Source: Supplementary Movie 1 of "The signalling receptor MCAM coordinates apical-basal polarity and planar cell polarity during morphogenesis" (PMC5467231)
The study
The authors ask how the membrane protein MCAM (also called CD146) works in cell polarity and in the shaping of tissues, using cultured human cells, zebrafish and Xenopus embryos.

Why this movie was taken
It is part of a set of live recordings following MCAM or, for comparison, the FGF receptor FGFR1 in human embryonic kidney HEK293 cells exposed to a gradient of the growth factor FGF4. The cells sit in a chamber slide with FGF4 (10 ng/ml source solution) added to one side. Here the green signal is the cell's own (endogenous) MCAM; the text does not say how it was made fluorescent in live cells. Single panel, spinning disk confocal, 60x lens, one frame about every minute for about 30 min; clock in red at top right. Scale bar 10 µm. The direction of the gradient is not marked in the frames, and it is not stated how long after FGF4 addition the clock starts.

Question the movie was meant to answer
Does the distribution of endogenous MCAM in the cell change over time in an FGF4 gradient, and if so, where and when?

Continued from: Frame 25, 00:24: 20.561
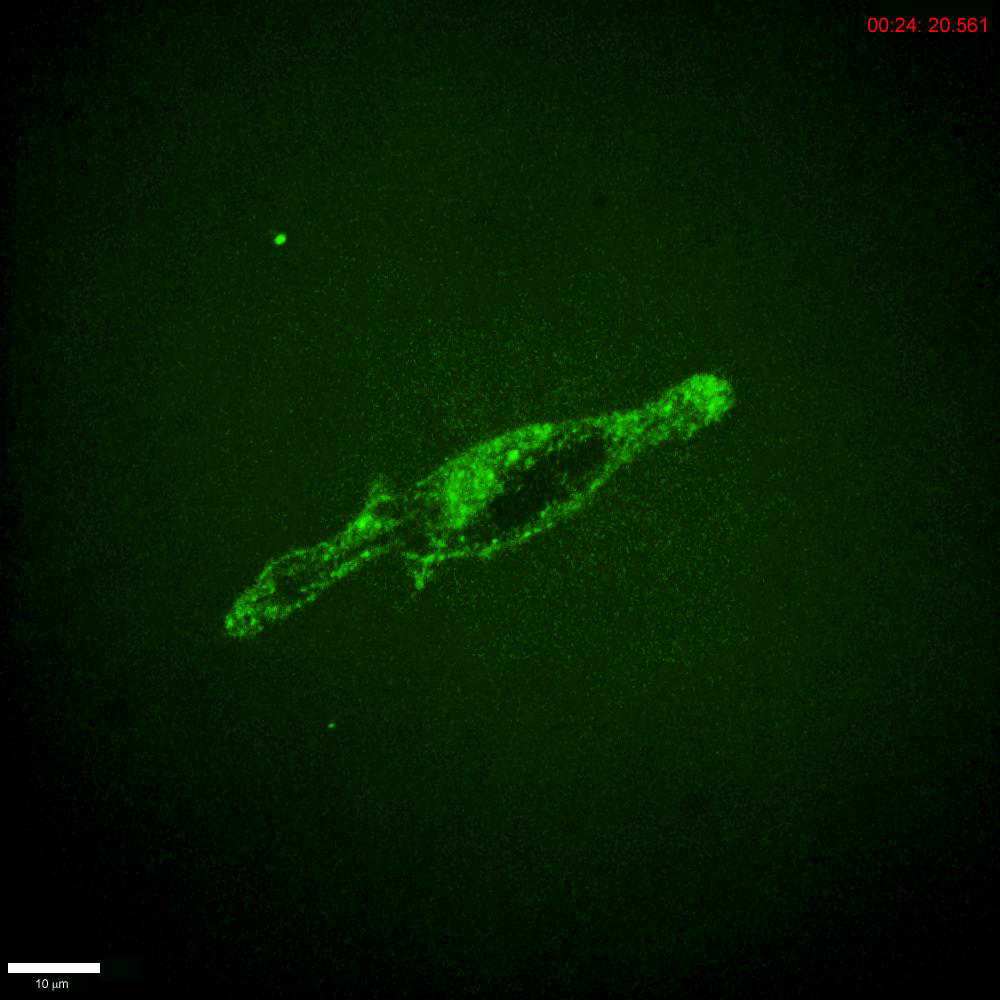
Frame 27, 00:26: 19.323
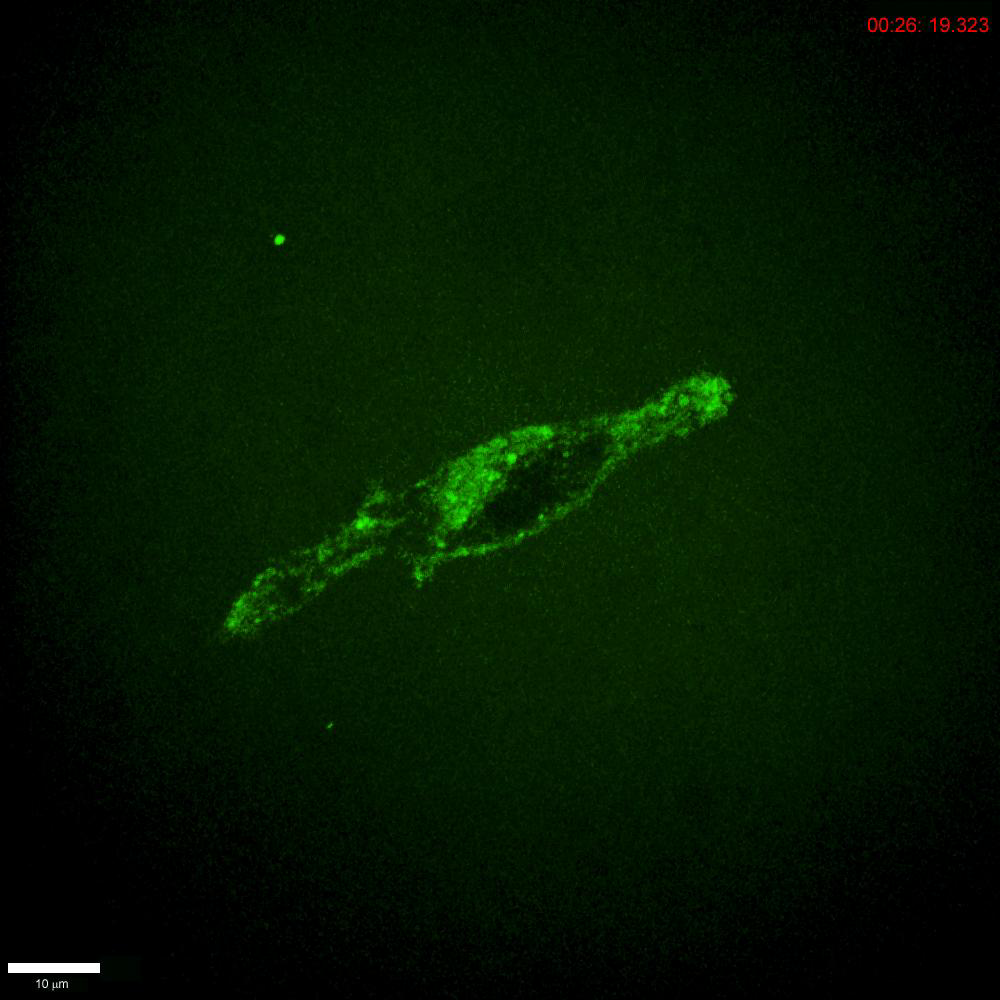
The cell holds its length and position, and MCAM's bias toward the nucleus-proximal cap neither grows nor fades. The dense cap breaks up into patches and puncta, while the neck behind it stays populated. The opposite tongue tip becomes more pointed, with a faint fringe reaching up to about 1 µm beyond it around 00:25. That fringe probably marks weak renewed protrusion, too slight to show that the cell is choosing this direction. Cap and tongue tip dim by similar fractions, leaving the cap about 1.5 to 1.6 times denser, so its new patchiness is a change in texture rather than a loss of MCAM to the other end. This does not look like steady capture of MCAM toward one FGF4 source.

The perinuclear zone stays dense as the cap and the tongue's margins thin, so uniform bleaching cannot explain the whole pattern. MCAM could be returning to this pool by endocytosis, but the overall drop in haze suggests a focus or detection change, and no transport is resolved. The flank spike clumps and then thins again, consistent with continuing small-scale actin turnover.

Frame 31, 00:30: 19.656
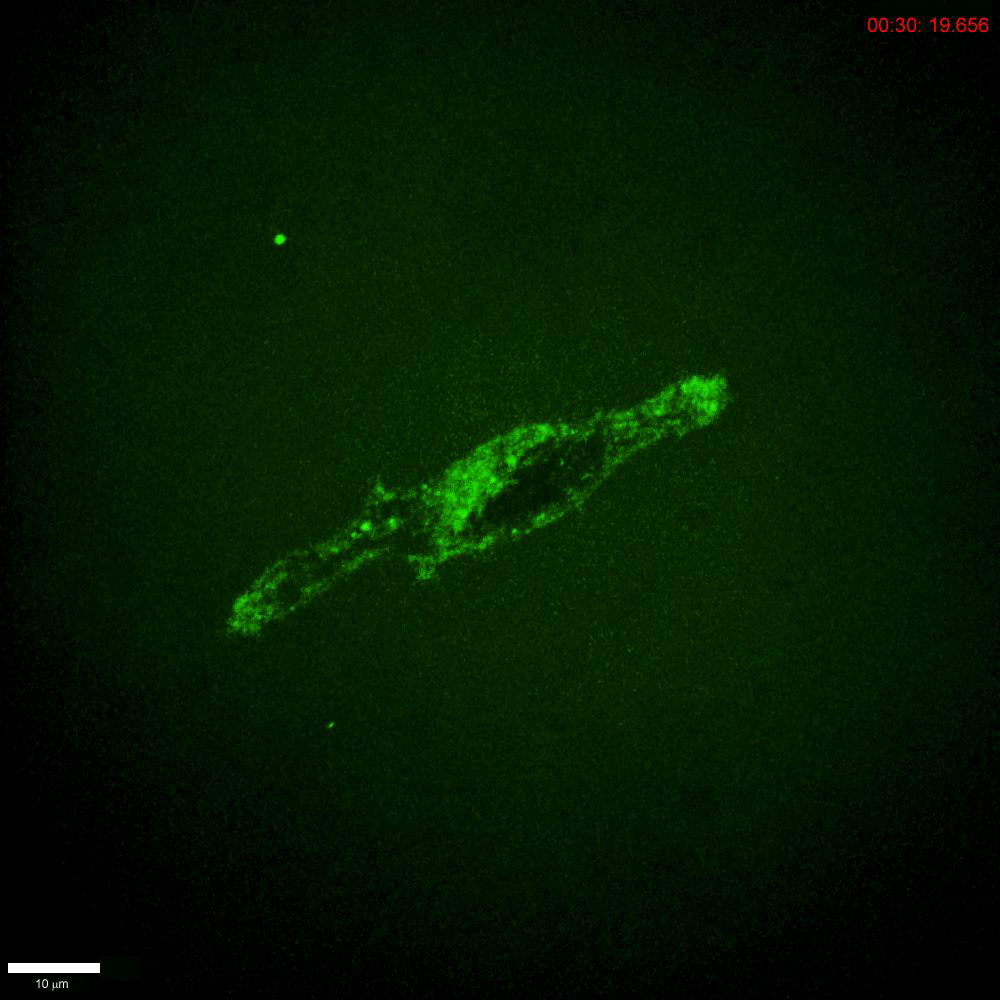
The cell ends the recording with MCAM gathered at both tips and beside the nucleus, not confined to one pole. The nucleus-proximal cap looks compact and dense again while the neck behind it thins. The opposite tongue changes more: its shaft thins to two margins and its tip rounds into a compact MCAM patch, gaining on the cap until the cap is only about 1.4 times denser, so the two ends become somewhat more alike. Both ends draw in by less than 1 µm, so membrane packing into blunt tips could explain much of this without directed delivery. A faint fringe beyond the tongue comes and goes, so weak protrusion continues there.

Where the tongue joins the cell body, clumped MCAM resolves into separate puncta, probably endosomes or carriers, but their direction cannot be read. The perinuclear zone now holds nearly a quarter of the visible MCAM, about twice its share at the start, so there is no sign of bulk export. Over 30 minutes, lost protrusions, slimming and this inward shift are the clearest changes; the modest cap bias was there from the start. With the gradient's direction unmarked and no unstimulated cell here, none of this can be assigned to FGF4.

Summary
MCAM sits at this HEK293 cell's surface and in internal pools, and it can be redistributed by trafficking, retention or movement of the membrane itself. At 00:00 MCAM outlines the cell and fills ruffles at both ends and on both flanks. By 00:06 the cell has pulled in most ruffles and become slimmer, carrying MCAM with the reshaping membrane. It then shortens, mostly before 00:14 and mainly from the tongue opposite the nucleus, from about 67 to 61 µm over the recording, without migrating. Weaker actin protrusion or stronger contraction could cause this, but neither is labelled.

MCAM is modestly denser at the nucleus-proximal tip from the start, about 1.3 to 1.7 times the opposite tip, with no lasting rise and a value near 1.4 at the end. The steadier change is inside: most of the cell dims, but the zone beside the nucleus keeps its brightness and fills in from a loose wedge to a broad, smooth area. Its share of the visible signal roughly doubles, from about 11% to 24%, with most of the rise between 00:06 and 00:22.

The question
The movie answers partly. MCAM's distribution does change: it is lost with the ruffles between 00:00 and 00:06, a growing share lies beside the nucleus from about 00:06, and both compact tips stand out against thinner margins by 00:30. The cap bias predates these changes and does not build, so I see no developing one-sided polarization. Membrane packing, bleaching and focus could account for part of the contrast: a stationary speck beside the cell fades to a fraction of its signal and partly recovers, so the focal plane probably moved. Whether FGF4 causes any of this is not answered, because the gradient's direction and the time since addition are unknown and this movie includes no unstimulated cell. In other work, differentiating muscle cells concentrate MCAM at one tip without any external gradient (PMC5703611).

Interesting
1. MCAM becomes relatively concentrated only on the nucleus's tongue-facing side and adjoining flank as the margins thin. Endocytic return to a recycling compartment is plausible, as is new synthesis held in the Golgi. I am fairly sure of the relative gain, but not that MCAM was added, because absolute brightness there barely changes. In a companion recording, RFP-tagged MCAM also gathers into a compact cluster on one side of the nucleus, over about two hours. Golgi and Rab11 markers, pulse-labelled surface MCAM, blocked endocytosis and z-stacks would test it.

2. The cell retracts unequally, by about 3.5 µm at the tongue and 2 µm at the cap, yet keeps its long axis. This could mean a global rise in contractility resisted by firmer adhesion near the nucleus. I am confident of the retraction; phototoxicity could also cause it, although a cell filmed for FGFR1 in a similar recording kept its broad end fan for 35 minutes. Actin, myosin and adhesion reporters, ROCK inhibition and imaging without FGF4 would help.

3. A cluster of bright MCAM puncta stays near the base of the shrinking thin flank spike throughout, and splits into separate spots by 00:30. This could be a local site of membrane uptake, an endosome cluster or an adhesion. Confidence in its identity is low, since single puncta cannot be tracked. Faster imaging with clathrin and paxillin markers would distinguish these.

